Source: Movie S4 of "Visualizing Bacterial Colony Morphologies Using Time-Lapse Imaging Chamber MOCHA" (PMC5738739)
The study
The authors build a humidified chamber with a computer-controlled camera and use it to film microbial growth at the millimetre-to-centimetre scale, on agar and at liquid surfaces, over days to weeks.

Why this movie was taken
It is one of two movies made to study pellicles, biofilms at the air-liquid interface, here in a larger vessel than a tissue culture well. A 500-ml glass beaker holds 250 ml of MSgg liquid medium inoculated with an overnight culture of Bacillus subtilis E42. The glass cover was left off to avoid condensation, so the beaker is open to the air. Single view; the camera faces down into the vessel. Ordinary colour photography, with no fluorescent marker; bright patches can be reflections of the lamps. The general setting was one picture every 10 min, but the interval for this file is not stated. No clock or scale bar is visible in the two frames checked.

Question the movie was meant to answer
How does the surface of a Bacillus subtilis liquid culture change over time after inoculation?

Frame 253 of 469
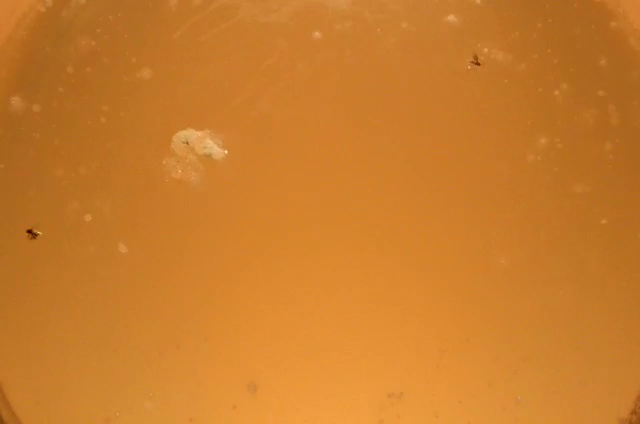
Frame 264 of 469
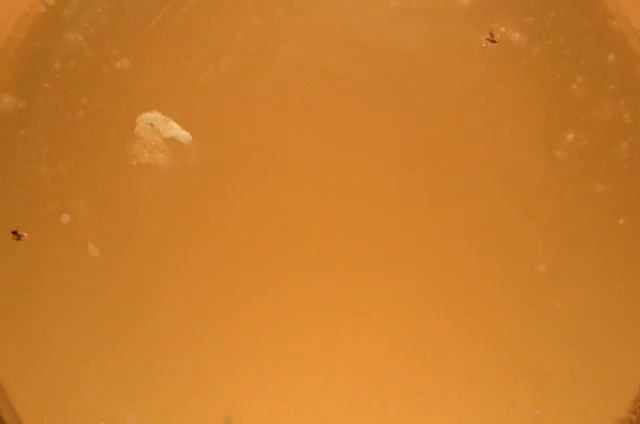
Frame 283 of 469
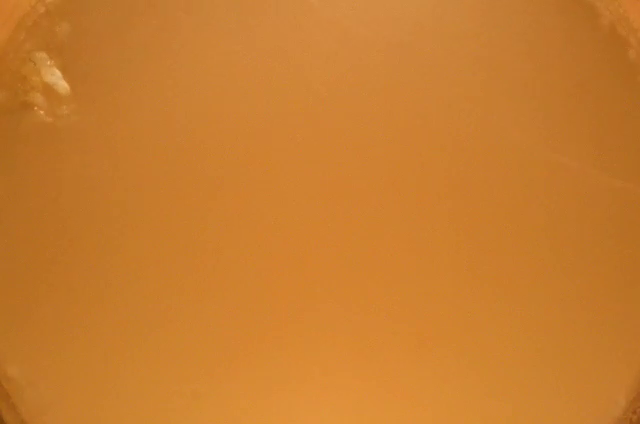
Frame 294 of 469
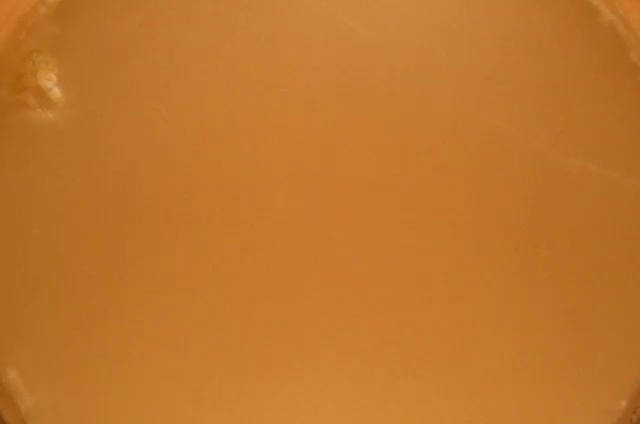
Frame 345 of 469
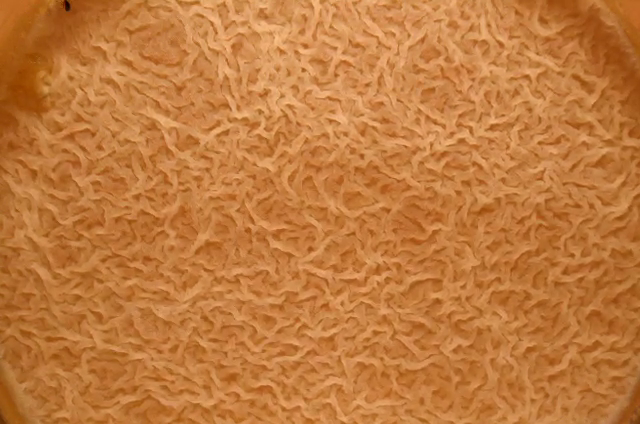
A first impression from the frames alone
Two successive surface layers: a flecked film is swept away, and its smooth successor is the one that wrinkles. The flecked layer crowds toward the glass and leaves view without forming lasting wrinkles. A smooth layer occupies its place, comes to rest by about 294, and buckles soon afterwards. This differs from the usual account in which one initial film thickens and wrinkles. Inference: the first film may be weakly cross-linked and displaced by surfactin-driven flow, while a second population at the fresh interface builds the mature matrix. Alternatively, it is one film continuously stretched thin at the centre, so that the front is only a thickness step.

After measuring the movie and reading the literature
Early surface film swept aside before pellicle wrinkles
In one filmed beaker of Bacillus subtilis (1 of 1), a speckled surface layer moved outward and was squeezed against the glass behind a moving edge, and the cleared surface later paled and wrinkled; the authors had already noted the outward displacement, and whether a second film replaced the first is untested.

First, what this film cannot settle. There is one beaker, no label, no thickness or surface-tension measurement, no surfactin mutant and no uninoculated control. Whether a second film replaced the first, and what drove the motion, are untested.

What is seen is clear. Flecks floating on the culture drift outward from about frame 140 and accelerate after 236. In the final sweep, 121 of 128 moving flecks travel outward. The surface behind them is smooth: texture falls from 2.2 to about 0.5 by 280, stays low until 296, then climbs as wrinkles form. The first reader's observation holds, though motion begins long before the named front.

Is one film being stretched, or an early film shoved aside? Until about 235 flecks come closer radially and separate around the circumference with almost no net area change, apart from some gain at the top. Later the layer is squeezed: 132 of 167 fleck triangles shrink over 244-252 and 80 of 93 over 268-274, when total area falls to 0.78. The same area measure on motionless mature wrinkles gives 1.005 (strains). Late compaction is measured on left and right; the bottom showed none at 236-244 and could not be followed. An edge advances on the right from 226 to 286 px with flecks outside it. Uniform stretching is excluded where flecks could be followed.

That does not establish two films. Faint streaks inside the clean zone also move outward at 4-5 px/frame, and the centre loses some blue/red before 272. Both fit a single film yielding and thinning in its middle. Afterwards the cleared surface, including the former flecked zone, pales and wrinkles, while scalloped material stays at the wall. Mature pellicle therefore forms on the cleared area; where its cells came from is unknown.

Radial shortening argues for pushing from the centre over pulling from the rim, but drainage at the wall, convection and flies remain possible. The well movie shows no sweep, though it has no flecks.

The source paper already reports features displaced to the beaker's edge before pellicle formation and suggests a surfactin burst; its Fig. 2d skips the interval. Related work reports a surfactin-linked fall in surface tension, wall climbing, then wrinkling, and delayed but not abolished pellicles without surfactin. New here are the long prelude, the edge and the compaction, in one beaker.

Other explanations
1. One continuous film yielding and thinning at its centre, front only a thickness step. For: outward-moving streaks in the clean zone, slow fall of central blue/red before 272. Against: only the uniformly stretched version is excluded, by compaction of the annulus; the centre-only version is not. About 0.4, level with the two-layer reading.
2. Film drawn up the glass from the rim. For: flecks vanish at the wall and a deposit stays; wall climbing is reported in PMC6499031. Against: pulling a cohesive film should lengthen it radially, but it shortens. A fluid film could be drained as well as pushed. About 0.15 as main driver.
3. Evaporation, temperature or lamp-driven convection. For: open beaker, 22-25 C swings, a lamp to one side in Fig. 1C. Against: a long accelerating sweep followed by rest. Not excluded without an uninoculated beaker. About 0.15.
4. Flies disturbing the surface or bringing the flecks. Specks lie near the fly at 107-121; they may explain flecks, not readily a radial sweep. About 0.1 for the flow.
5. Zoom, refocus or splice: below 0.03.
Rivals overlap: 1 concerns layer identity, 2-4 the driver.

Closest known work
Nearest: PMC5738739 (opened, the source) reports the same event in the same beaker and proposes surfactin. Left as new: the long accelerating prelude, the material edge and the measured compaction, in one beaker.
PMC6499031 (passages opened): abrupt fall in surface tension at about 17 h attributed to surfactin, film thickens, climbs the wall at 1.3 mm/h at about 25 h, wrinkles at about 49 h. Same order of events; no swept-away first film in the passages read.
PMC9005697 (passages opened): elasticity peaks, dips (cell death, restructuring, possibly surfactin), then strengthens. Weak-then-strong sequence, no lateral displacement in the passages read.
PMC11754971 (passages opened): deleting surfactin synthesis delayed pellicles in 9 of 12 isolates and added surfactin advanced them; linked to eps expression and growth, not essential. No outward flow in the passages read. It offers a route by which surfactin matters without any sweep.
PMC7798449 (abstract only): surfactin not essential for pellicles.
PMC9603562 (abstract only): surfactant-driven corner flows, different geometry.
Angelini et al. 2009 is known only through citation in PMC6499031; not found.

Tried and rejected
- Linear divergence over all flecks was positive, which spoke for stretching; it is biased when flecks surround an empty centre. Local triangles and pair strains reversed it.
- An early image-flow attempt failed for a missing library.
- Absolute speeds abandoned: interval unstated and Fig. 2d times do not fit even spacing.
- Front fit accepted only for 264-276; right-sector innermost-fleck statistic is unreliable from 272, when it drops to 133-157 px by picking up other detections.
- Bottom-corner registration unusable after about 250.
- Streak tracks on column x=300 rejected as erratic, and x=320 after 274.
- The fixed line at right after about 280 may be a reflection and was not used.

